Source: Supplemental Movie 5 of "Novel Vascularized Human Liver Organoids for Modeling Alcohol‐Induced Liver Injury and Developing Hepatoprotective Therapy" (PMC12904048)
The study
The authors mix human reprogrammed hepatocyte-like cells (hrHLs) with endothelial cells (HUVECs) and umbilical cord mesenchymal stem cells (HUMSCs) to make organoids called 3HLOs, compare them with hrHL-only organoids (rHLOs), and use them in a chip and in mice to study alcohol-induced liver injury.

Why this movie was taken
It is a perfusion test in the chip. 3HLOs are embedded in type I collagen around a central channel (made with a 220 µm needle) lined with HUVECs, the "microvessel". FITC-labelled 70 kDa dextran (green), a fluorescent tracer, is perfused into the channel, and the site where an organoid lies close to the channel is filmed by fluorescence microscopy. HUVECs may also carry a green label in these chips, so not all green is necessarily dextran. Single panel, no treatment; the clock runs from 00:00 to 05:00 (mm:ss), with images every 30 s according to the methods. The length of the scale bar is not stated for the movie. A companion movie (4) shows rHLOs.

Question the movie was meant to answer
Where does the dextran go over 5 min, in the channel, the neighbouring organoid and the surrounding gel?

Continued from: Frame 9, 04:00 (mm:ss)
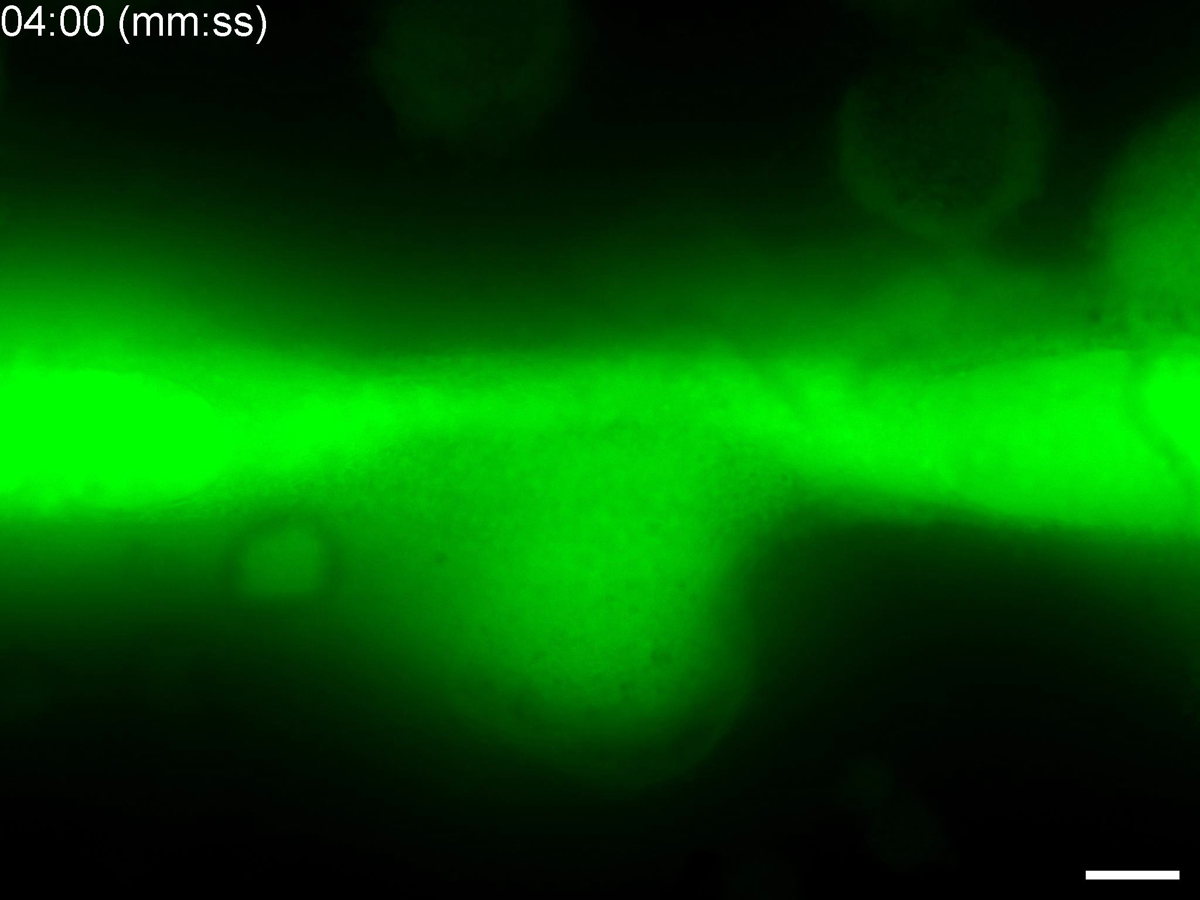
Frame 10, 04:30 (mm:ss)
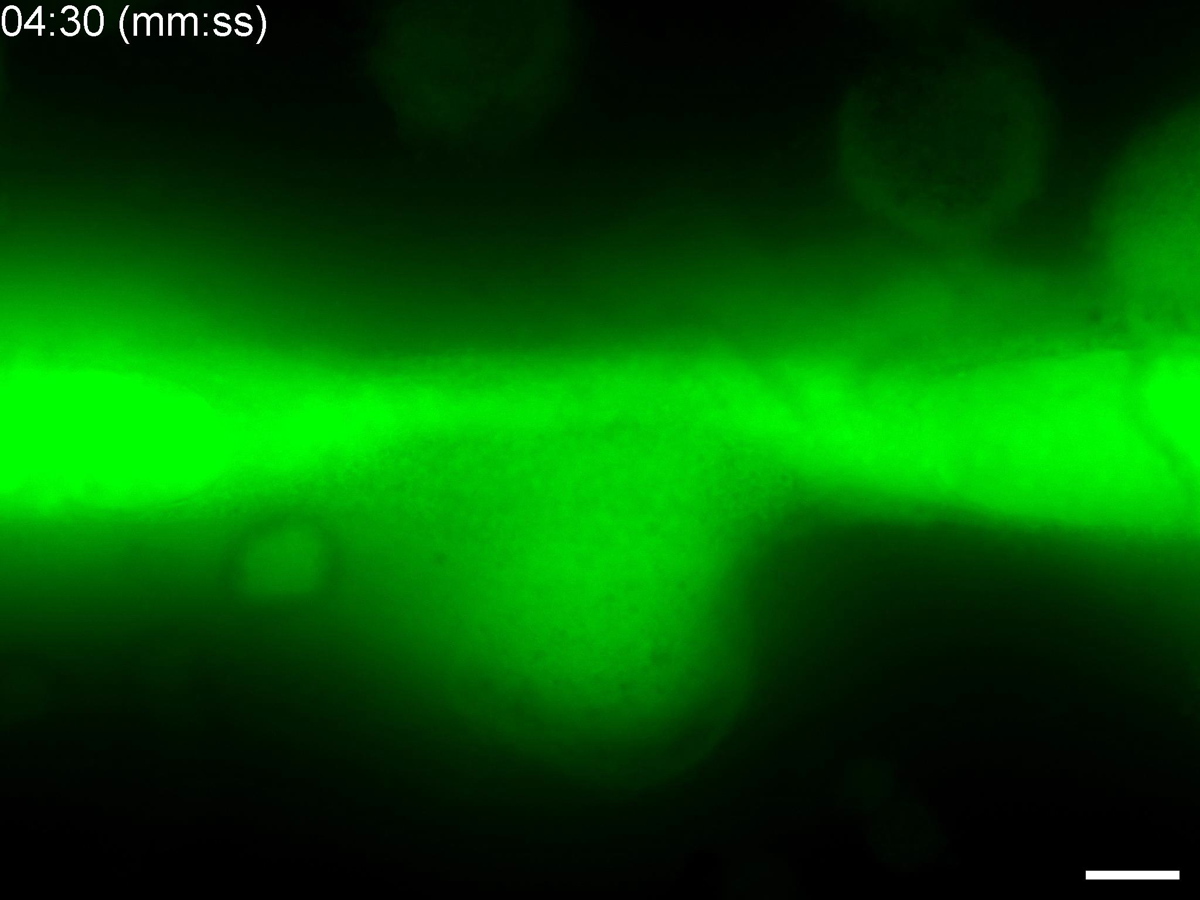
Dextran continues its seep into the collagen at much the same pace. The gel flanking the brightest stretch of lumen gains about 5–6% while the lumen and the large body's core stay level, still as a smooth gradient, and the halo's outer limit moves out roughly another 10 µm, taking the channel as about as wide as the needle. The leak is therefore not yet levelling off. The small rounded body keeps its dark rim and gains no more than the gel beside it.

The large body is steady in its core, and its two flanks differ. Toward the leaky stretch its signal grades into filled gel, while the corner on its other side, bordered by both the body and a bright lumen, is dimmer though still slowly filling. Tracer therefore crosses that side too, but less of it accumulates.

A faint curved outline lies just outside the bright region on this side and around the far pole, possibly the organoid's outer cell layer. Signal fades from the bright core before reaching it. That would favour an organoid holding dextran inside a less permeable rim, but a lined pocket remains possible. Distant organoids gain a few percent, slightly more than the gel near them.

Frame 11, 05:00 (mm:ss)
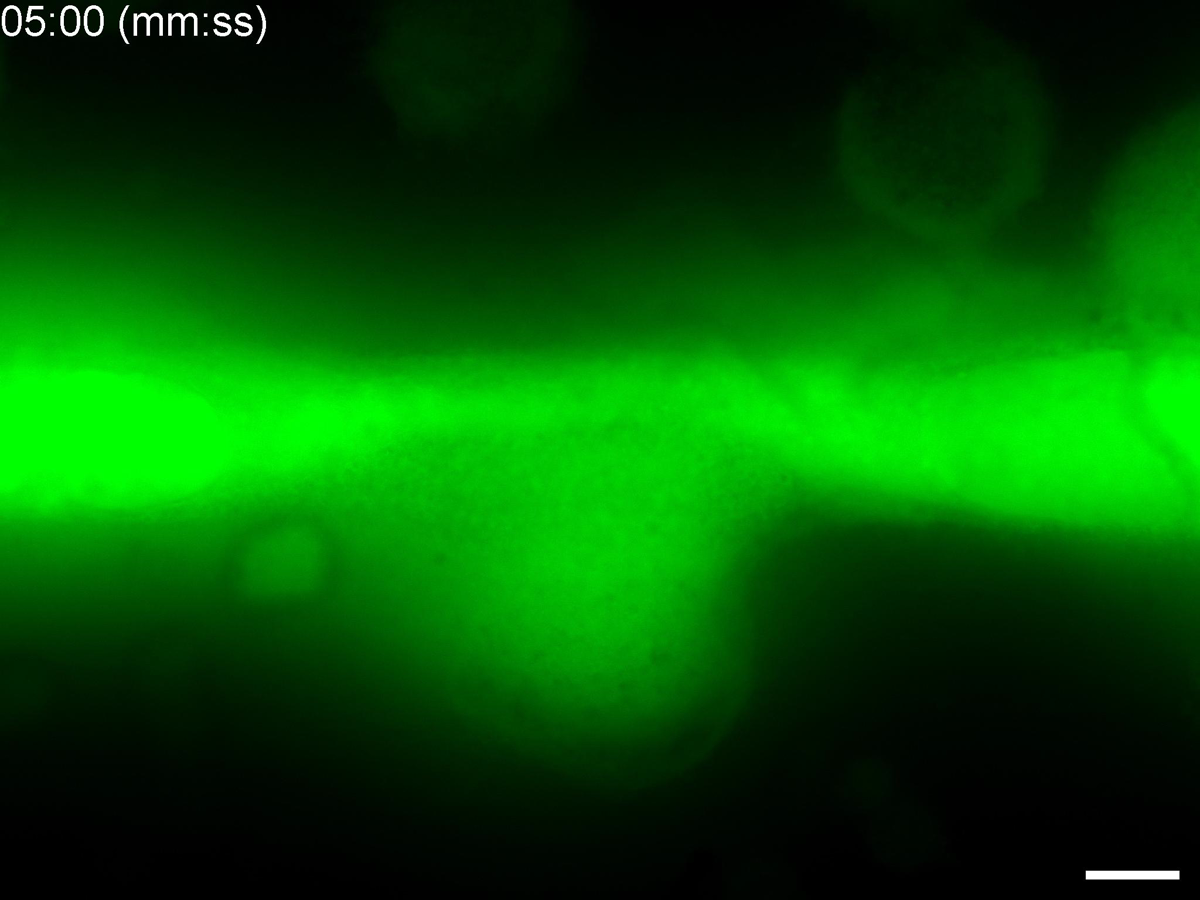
Dextran is still spreading at the end. The lumen and large body dim by 2–3% together in this interval, probably from illumination, which hides any gain in the nearest gel; yet gel farther out brightens by about a tenth and the halo's outer limit moves on. The corner between the large body and the far stretch of lumen is no longer dark, but holds less signal than gel at the same distance from the brightest stretch. The barrier therefore remains uneven to the end.

The fine dark specks across the large body keep their places, so they are probably anchored cells or matrix. Fine texture over the lumen is equally fixed, so this does not separate an organoid from a lined side pocket.

Over the five minutes, tracer stayed concentrated in the lumen and large body while the halo advanced by about half a channel width. Distant organoids brightened by about 35–45%, in absolute terms more than the gel beside them, so slow arrival is possible, though out-of-plane haze is not excluded. Because the body was already bright at clock zero, the movie shows retention of signal there better than it shows entry, and it cannot separate tissue penetration from tracer above or below.

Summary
The chip models blood-to-liver exchange: 70 kDa dextran fills a HUVEC-lined collagen channel, and tracer that crosses the lining can diffuse through the gel toward nearby organoids. At 00:00 the lumen was already filled, and a large rounded body beside it, probably a 3HLO, was already strongly fluorescent, so first entry was missed. From 00:00 to 00:30 the halo in the gel widened fastest, though a focus shift may have added to this; the next step was small. From 01:00 to 05:00 it kept widening at a nearly constant pace, as a smooth gradient without a jet, and had not levelled off. Its outer limit moved about half a channel width in all, roughly 100–130 µm if the channel kept the needle's width. Steady spread suggests that crossing a permeable or incomplete lining limits the rate. The image at 03:30 repeats that at 03:00, so timing there is uncertain. The gel in the corner between the large body and the far lumen also filled, but less. The large body's core stayed steady, dimmer than the lumen, while its faint margin slowly gained signal. The lumen's brightest part was saturated, so concentration changes there are hidden.

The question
The movie answers this partly. Dextran stays most concentrated in the channel and leaks progressively into the nearby gel, unevenly along the wall (compare 00:00, 00:30, 02:30 and 05:00). The adjoining body probably holds dextran, since it is far brighter than distant organoids, but it was bright at 00:00 and no front crosses its core. The movie therefore shows retained signal rather than entry. It cannot exclude a side pocket of the channel, tracer above or below the organoid, or a contribution from labelled HUVECs. Distant organoids brightened by about 35–45%, in absolute terms more than the gel beside them; slow arrival is possible but unproven. In the companion rHLO movie, the channel also leaks, yet two organoids next to it stay dim, below a tenth of lumen brightness, for 5 min. Being beside a leaky channel is thus not enough to make an organoid bright. The contrast favours better filling of the 3HLO, but it is one chip each, with unknown exposure, and a side pocket here is not excluded. The leak itself is not specific to 3HLO chips. Human endothelial microvessels against collagen leaked 20 and 150 kDa dextran early in culture and tightened over days [PMC5741747], so an immature lining is a plausible cause.

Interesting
1. The lining leaks unevenly: at matched distance, gel in the corner beyond the large body gained about half as much as gel beside the brightest stretch. HUVEC coverage, junctions or local lumen concentration may differ. Confidence is moderate for the pattern and low for the cause. Test: map VE-cadherin and dextran in the same chip by confocal microscopy, with an unlined channel as control.

2. A distant organoid near the channel shows a faint ring at 00:00 that becomes clearer by 02:30–05:00, while both rim and centre brighten. Bleaching alone would not brighten them; the outer cells may bind or slow tracer, but haze or a focus shift could do the same. Confidence is low. Test: image it without dextran, then in optical sections with two differently coloured dextran sizes.

3. The small rounded body keeps a dark rim while its interior, rim and surroundings gain almost equally, so relative contrast falls. Equal gains are what tracer above and below would add, so neither uptake nor exclusion is shown. Confidence is moderate for the pattern and low for the cause. Test: stain nuclei and matrix, compare 4 and 70 kDa dextran, and image by confocal.

